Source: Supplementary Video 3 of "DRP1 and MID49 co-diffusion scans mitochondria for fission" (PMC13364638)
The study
The authors use live super-resolution microscopy, particle tracking and simulations to study how DRP1, a large GTPase needed for mitochondrial division, behaves on mitochondria in cultured human cells, and how its adaptor proteins affect it.

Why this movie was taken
It is part of the basic description of DRP1 under steady-state conditions, with no drug or stress treatment. The cells are U2OS cells in which DRP1 is tagged with mEGFP at its own gene by CRISPR–Cas9, so it is not overexpressed; some untagged DRP1 may remain. Magenta is mEGFP–DRP1; the paper treats the separate spots as DRP1 oligomers of unknown size. Green is MitoTracker, a mitochondrial dye. It is a single merged panel, a small region imaged by 2D structured illumination microscopy (SIM) in one z-plane, so objects can move in and out of focus. Stated frame interval 112 ms; the printed clock runs from 0 to about 30.7 s (h:mm:ss). Scale bar 0.5 µm.

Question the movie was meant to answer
Where is DRP1 on the mitochondria, does it move or change over time, and how does it relate to any change in mitochondrial shape or division?

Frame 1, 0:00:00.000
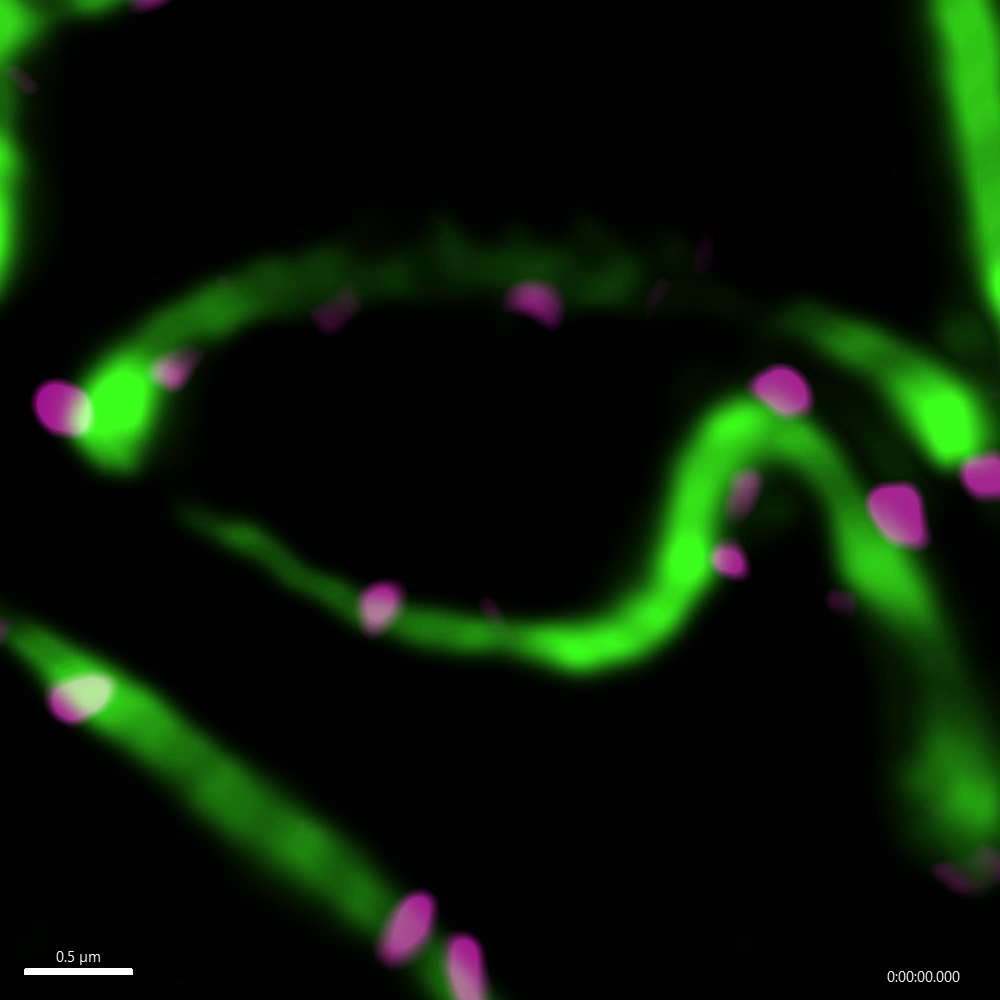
The mitochondria in this resting U2OS cell are tubules that divide with the help of DRP1, a dynamin-family GTPase. From other work, DRP1 exchanges between cytosol and the outer membrane, where adaptors such as MFF and MiD49/51 recruit it. There it oligomerises, and a ring that closes around the tubule uses GTP hydrolysis to constrict it, usually where ER and actin have already narrowed it. Many membrane-bound oligomers never lead to division, so the movie asks what they do the rest of the time: stay put, travel along the membrane, grow or disperse.

At the start, DRP1 already sits on the mitochondria as separate oligomers of varied brightness, nearly all touching a tubule. Most lie against one side of it, including along both flanks and near the crest of the sharply bent mitochondrion, where the tubule is not obviously pinched. Others cap the swollen, MitoTracker-rich tips of neighbouring mitochondria, perhaps left from earlier divisions, though one frame cannot show that. One oligomer spans the thin, tapering arm of the bent mitochondrion, and two sit close together where a straight tubule dims; these are plausible constriction sites. Dim stretches may instead be tubule leaving the focal plane, so a gap in MitoTracker alone does not establish division.

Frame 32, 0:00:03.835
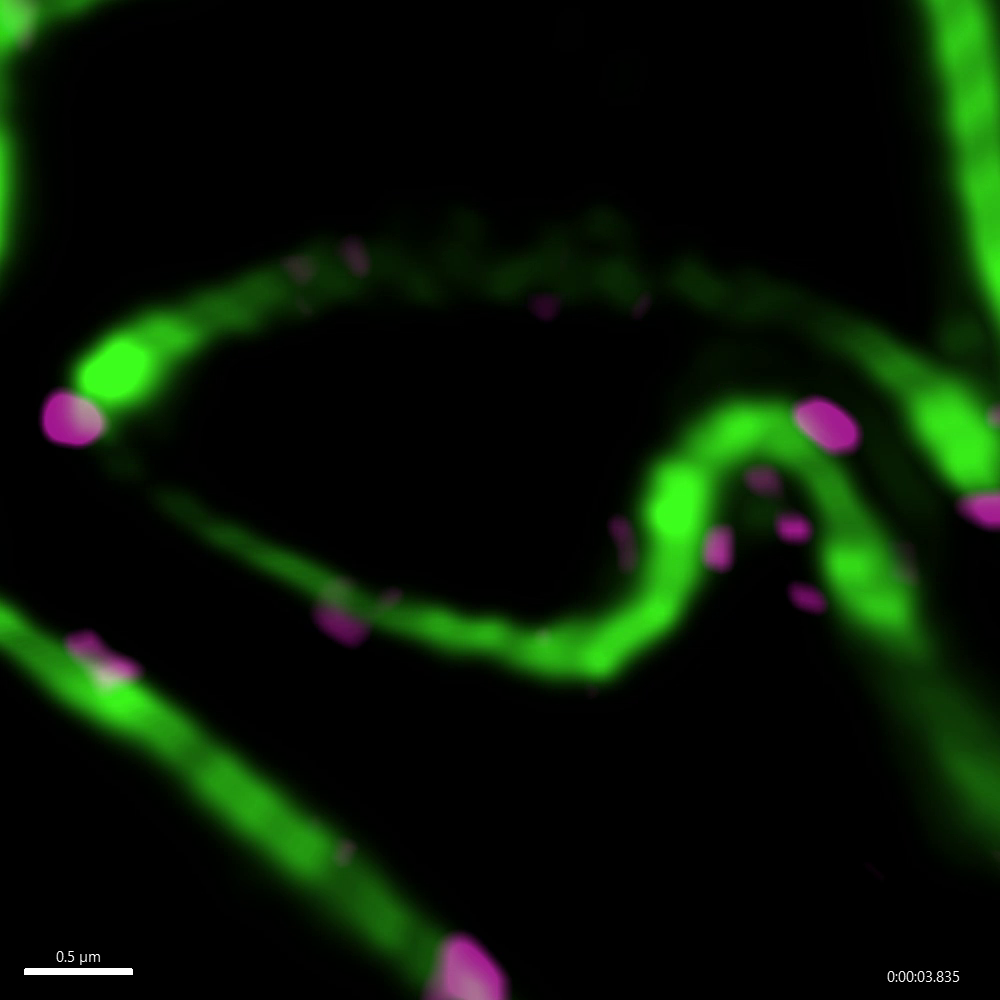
DRP1 oligomers are remodelling and moving within seconds, without dividing the mitochondria they sit on. On the straight tubule, the paired oligomers converge by about 1.1 s, become one by 1.8 s, then shift together along the tubule, which shows no break. They probably coalesced, though they may only be too close to resolve. On the bent mitochondrion, DRP1 from the outer flank shifts about 0.4 µm toward the crest between about 0.6 and 1.8 s, passing through a split, elongated form before compacting. The neighbouring crest oligomer stretches, shrinks and is gone by 3.8 s, through disassembly, merger or loss of focus. Such behaviour probably reflects weakly anchored assemblies diffusing and exchanging subunits, not closed rings.

The oligomer across the thin arm dims and breaks into smaller spots beside it while the arm stays continuous, so that candidate constriction was not productive here. Faint MitoTracker now bridges the upper tubule's gap, favouring defocus over division there. The thin arm had ended about 0.3 µm short of the swollen tip, with almost no MitoTracker between them. From about 3.5 s a faint MitoTracker nub emerges beside the tip's DRP1 and points at the arm's end: a link that is either growing or coming into focus.

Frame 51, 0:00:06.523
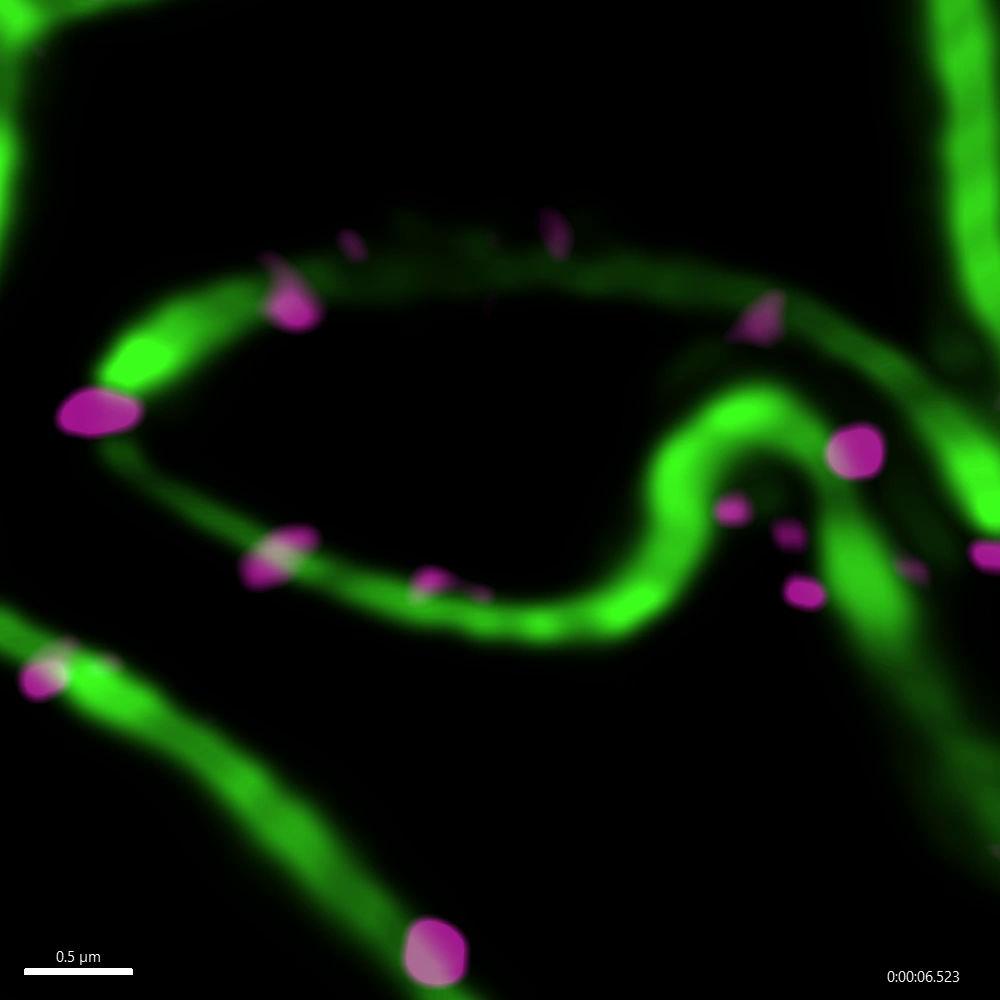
DRP1 keeps merging, splitting and changing position while the membrane under it stays connected. In the hollow of the bend, two oligomers draw together into one elongated body by about 5.4 s, which compacts by 6.2 s, touches a third and parts from it by 6.5 s, so contact does not always mean fusion. On the straight tubule, DRP1 separates into two pieces around 5.4 s, and most of its signal ends up about 0.3 µm further along.

The large crest oligomer rounds up and slides onto the outer shoulder, where the tubule looks narrower but unbroken. DRP1 on the thin arm fades, then brightens across it again from about 5.8 s, so its earlier loss was not final. Recruitment could explain this, but DRP1 and MitoTracker also strengthen along the upper tubule, so refocusing probably contributes.

By about 4.4 s the thin arm's MitoTracker has reached the oligomer at the upper tubule's swollen tip. The arm itself did not brighten as the space closed, so a new contact or fusion is possible, as well as an existing link coming into focus. Either way, that DRP1 now lies where tip and arm meet and may mark a junction or constriction rather than a free-end cap.

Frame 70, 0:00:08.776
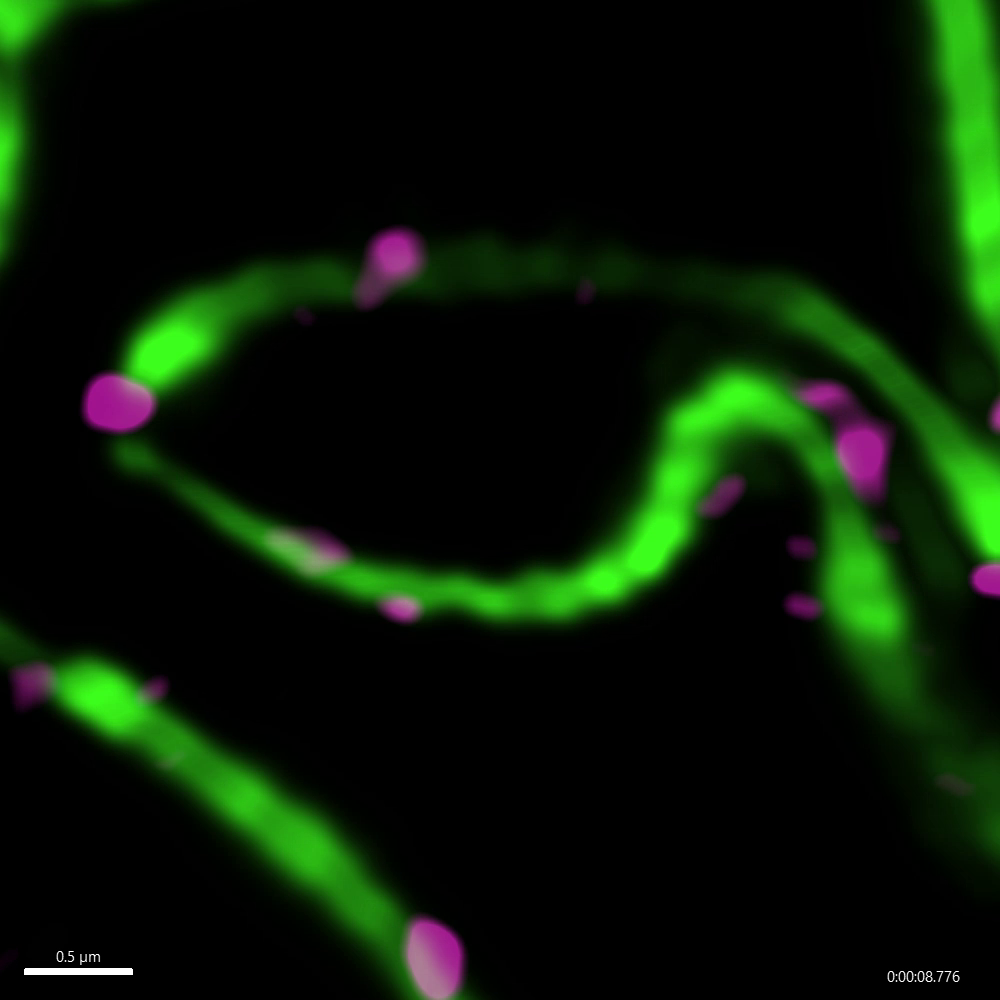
DRP1 is moving around as well as along the mitochondria, and crossing a tubule is evidently not enough to divide it. On the far shoulder of the upper tubule, an oligomer stretches across by 7.2 s, compacts there, then is gone by 8.8 s while MitoTracker stays continuous. On the stretch of the thin arm nearer the bend, a small oligomer fades from the inner flank as a streak and reappears on the opposite flank by about 8.2 s, probably the same assembly rounding the membrane. The larger oligomer spanning the thin arm shifts and flattens along it.

Some neighbours trade signal: on the upper tubule one oligomer dims as the next grows, which could be subunit transfer or movement. The large shoulder oligomer extends an arm over the crest, where a faint spot had appeared, probably by merger.

Two sites deserve watching. MitoTracker dims sharply beyond the DRP1 at the straight tubule's end, and a small gap now separates the thin arm from the DRP1-capped tip. Defocus could explain the first, and earlier continuity at the second was never certain, so neither establishes division.

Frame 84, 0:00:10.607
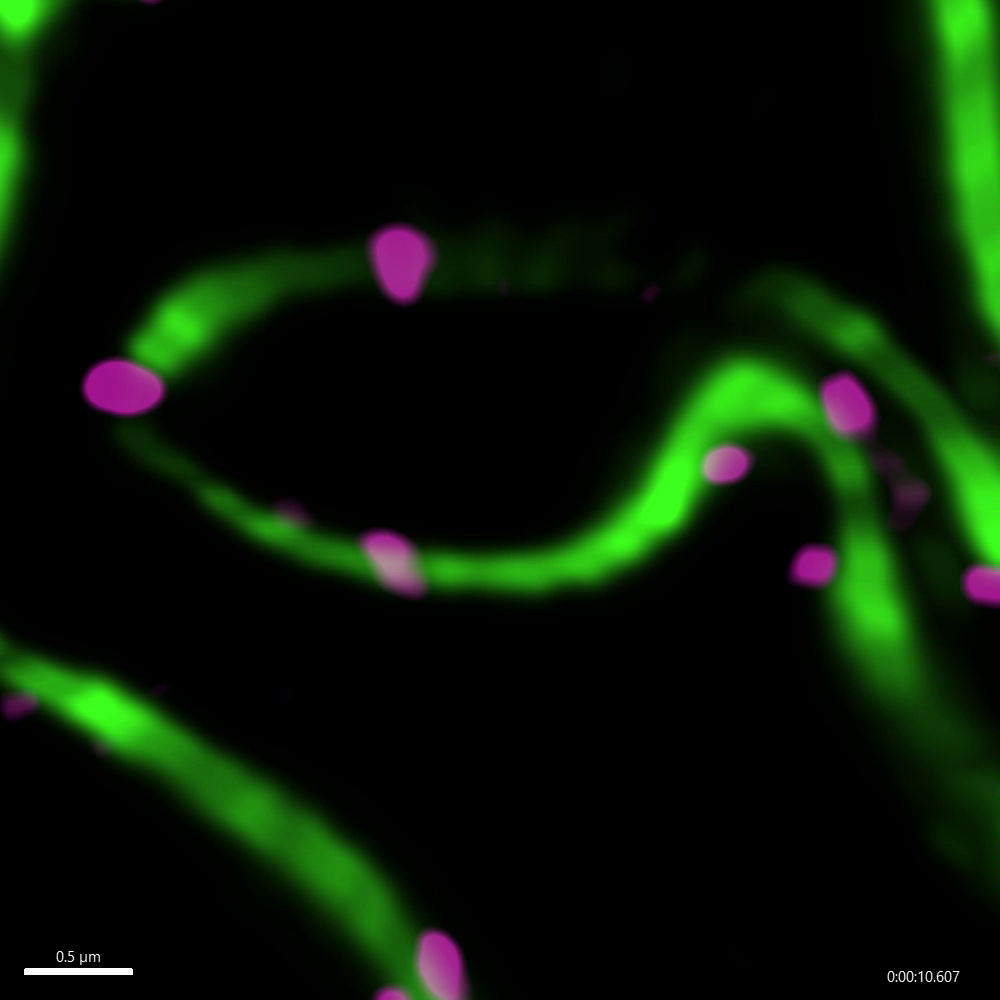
DRP1 assemblies are coalescing into larger bodies, some spanning a tubule, without visibly cutting it. On the thin arm, the spanning oligomer stretches along one flank by about 9.5 s and compacts opposite the spot on the other flank. They join across the tubule by 10.0 s and form one body by 10.4 s, leaving a faint remnant behind, while MitoTracker stays continuous beneath. Opposing patches meeting this way could be a route to a ring, but closure is unresolved here.

At the bend, DRP1 passes from the shoulder back into its crest arm, compacting there by 9.8 s and leaving faint trailing signal. The inner-flank oligomer rounds up and brightens, probably through gathering subunits or refocusing.

MitoTracker is again continuous past the straight tubule's swollen end, favouring defocus over division there. A gap opens at the upper tubule's far shoulder, but the neighbouring stretch dims too and little DRP1 is present, so defocus is likelier than division.

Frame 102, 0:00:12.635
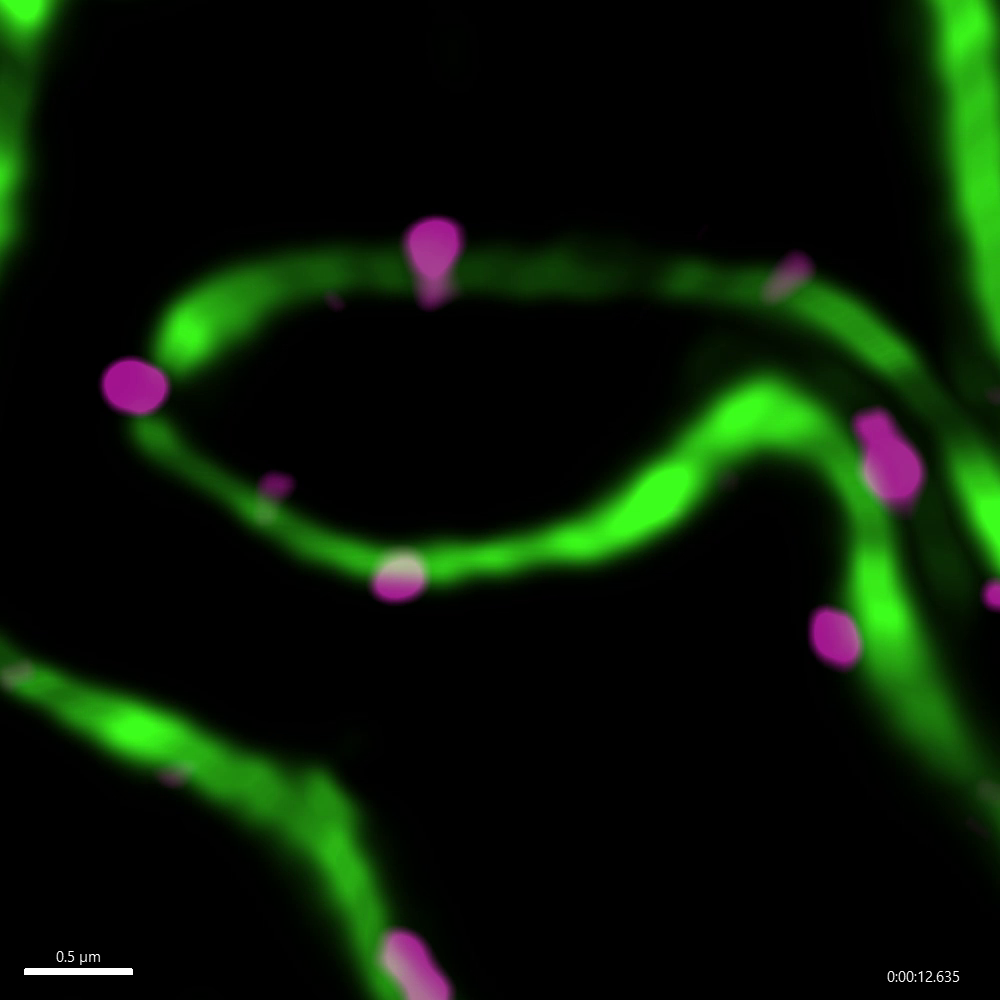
DRP1 crosses tubules and then leaves again, so these contacts look reversible rather than committed. On the thin arm, the body formed by the joined patches shifts to one flank by 11.3 s. On the upper tubule, the oligomer stretches across, becomes two-lobed by 12.0 s, then gathers mostly on the outer flank. At the far shoulder, faint DRP1 crosses the membrane by 12.3 s and compacts on its outer side; MitoTracker is again continuous there, supporting defocus for the earlier gap.

The inner-flank oligomer at the bend shrinks steadily and vanishes while the adjacent tubule stays bright, favouring disassembly, though DRP1 leaving focus remains possible. On the lower arm, DRP1 dims to a streak, then reappears bright about 0.3 µm along by 12.0 s, probably the same assembly in transit. The shoulder oligomer absorbs faint neighbours, then becomes lobed.

The straight tubule raises a faint MitoTracker nub at about 11.8 s, which becomes a small loop by 12.1 s and merges into a kinked bulge by 12.2 s. No DRP1 is visible there; the cytoskeleton may be plucking the membrane out of the tubule. The thin arm again reaches the DRP1-capped tip, leaving division there unsupported.

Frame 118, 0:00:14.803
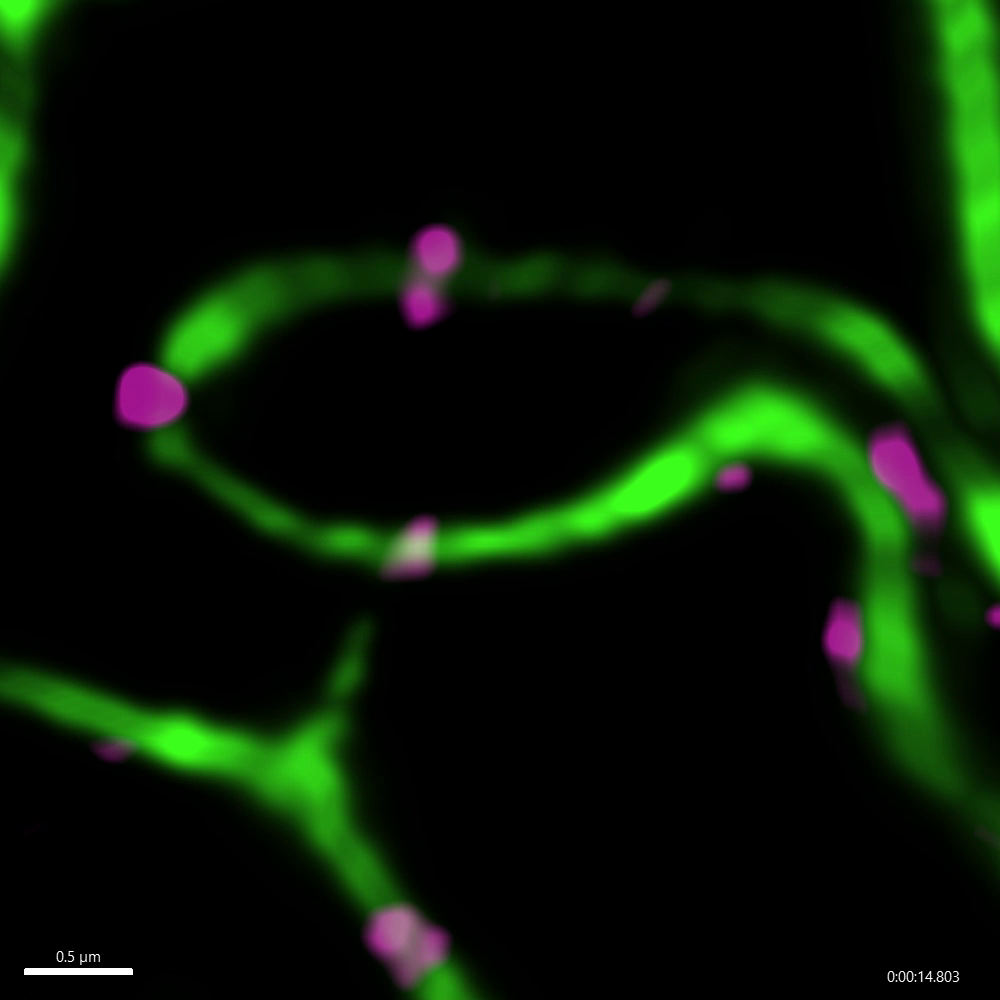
The straight tubule is sending out a thin side branch, which makes pulling by a motor the likely cause of its earlier kink. A distinct nub stands on the kink by 12.9 s. The branch then lengthens at roughly 0.4 µm/s, at first as a bead beyond a short stub, reaches about 0.6 µm and stops growing by about 14.5 s, while the parent tubule is drawn into a three-way junction. In other cells, the kinesin-1 motor KIF5B drives rapid extension and retraction of such thin tubules along microtubules (PMC7478960); neither is labelled here. No DRP1 is visible along the branch, so this shape change does not appear to need a visible oligomer. The branch points toward the thin arm but has not reached it.

DRP1 continues to cross membranes reversibly. On the thin arm, it extends to the opposite flank by 13.7 s, becomes two-lobed, then lies across the continuous tubule. On the upper tubule, an inner-flank patch spreads, separates and regathers into a dumbbell. DRP1 also straddles the straight tubule without cutting it.

DRP1 reappears on the bend's inner flank from about 13.1 s, making its earlier loss less clearly disassembly; refocusing or fresh recruitment could explain its return.

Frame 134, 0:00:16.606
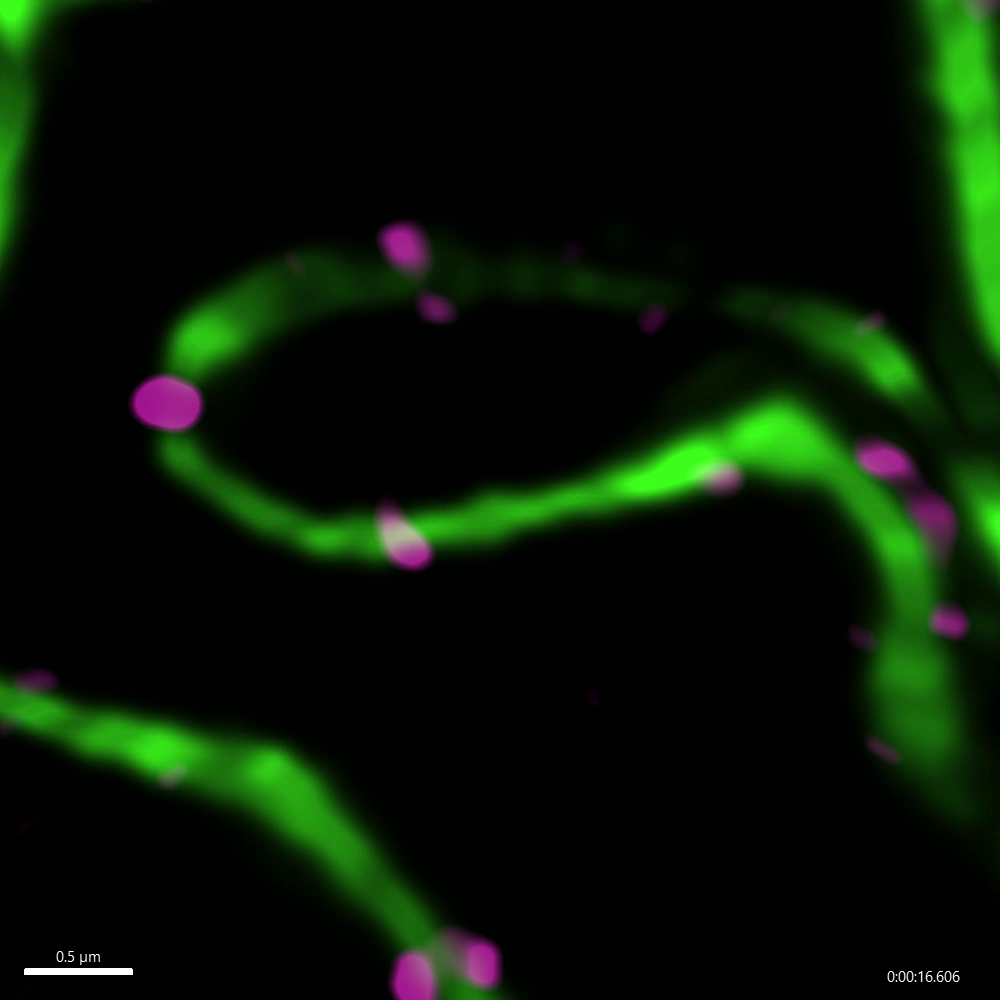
The straight tubule loses its side branch within about 1.2 s. Between 15.25 and 15.4 s a gap opens partway along it, leaving a MitoTracker bead about 0.1 µm beyond a shrinking stub. The bead fades near its place by 15.7 s, while the stub sinks back and leaves a smooth curve by 16.6 s. The stub's recoil fits membrane tension drawing the junction back after a motor let go. The bead may have left focus on a neck too thin to see, or the tip may have broken off; in other cells such tubules either retract or detach (PMC10998583). No DRP1 is visible at the gap or the branch's base, so scission is unproven.

Much DRP1 is meanwhile fragmenting. On the lower arm, the inner-flank oligomer stretches into a streak and dwindles to faint spots, while the shoulder assembly splits into a chain along the outer flank. The upper tubule's dumbbell separates into two shrinking lobes, and DRP1 on the straight tubule elongates, then parts onto opposite flanks. Others hold: the assembly on the thin arm keeps its size, the bend's inner-flank oligomer roughly doubles, and the large one at the tip junction shrinks only slightly.

A MitoTracker gap reopens at the far shoulder beside a DRP1 spot that grew, then shrank. The surrounding tubule is dim and an earlier gap here closed, so division remains unproven.

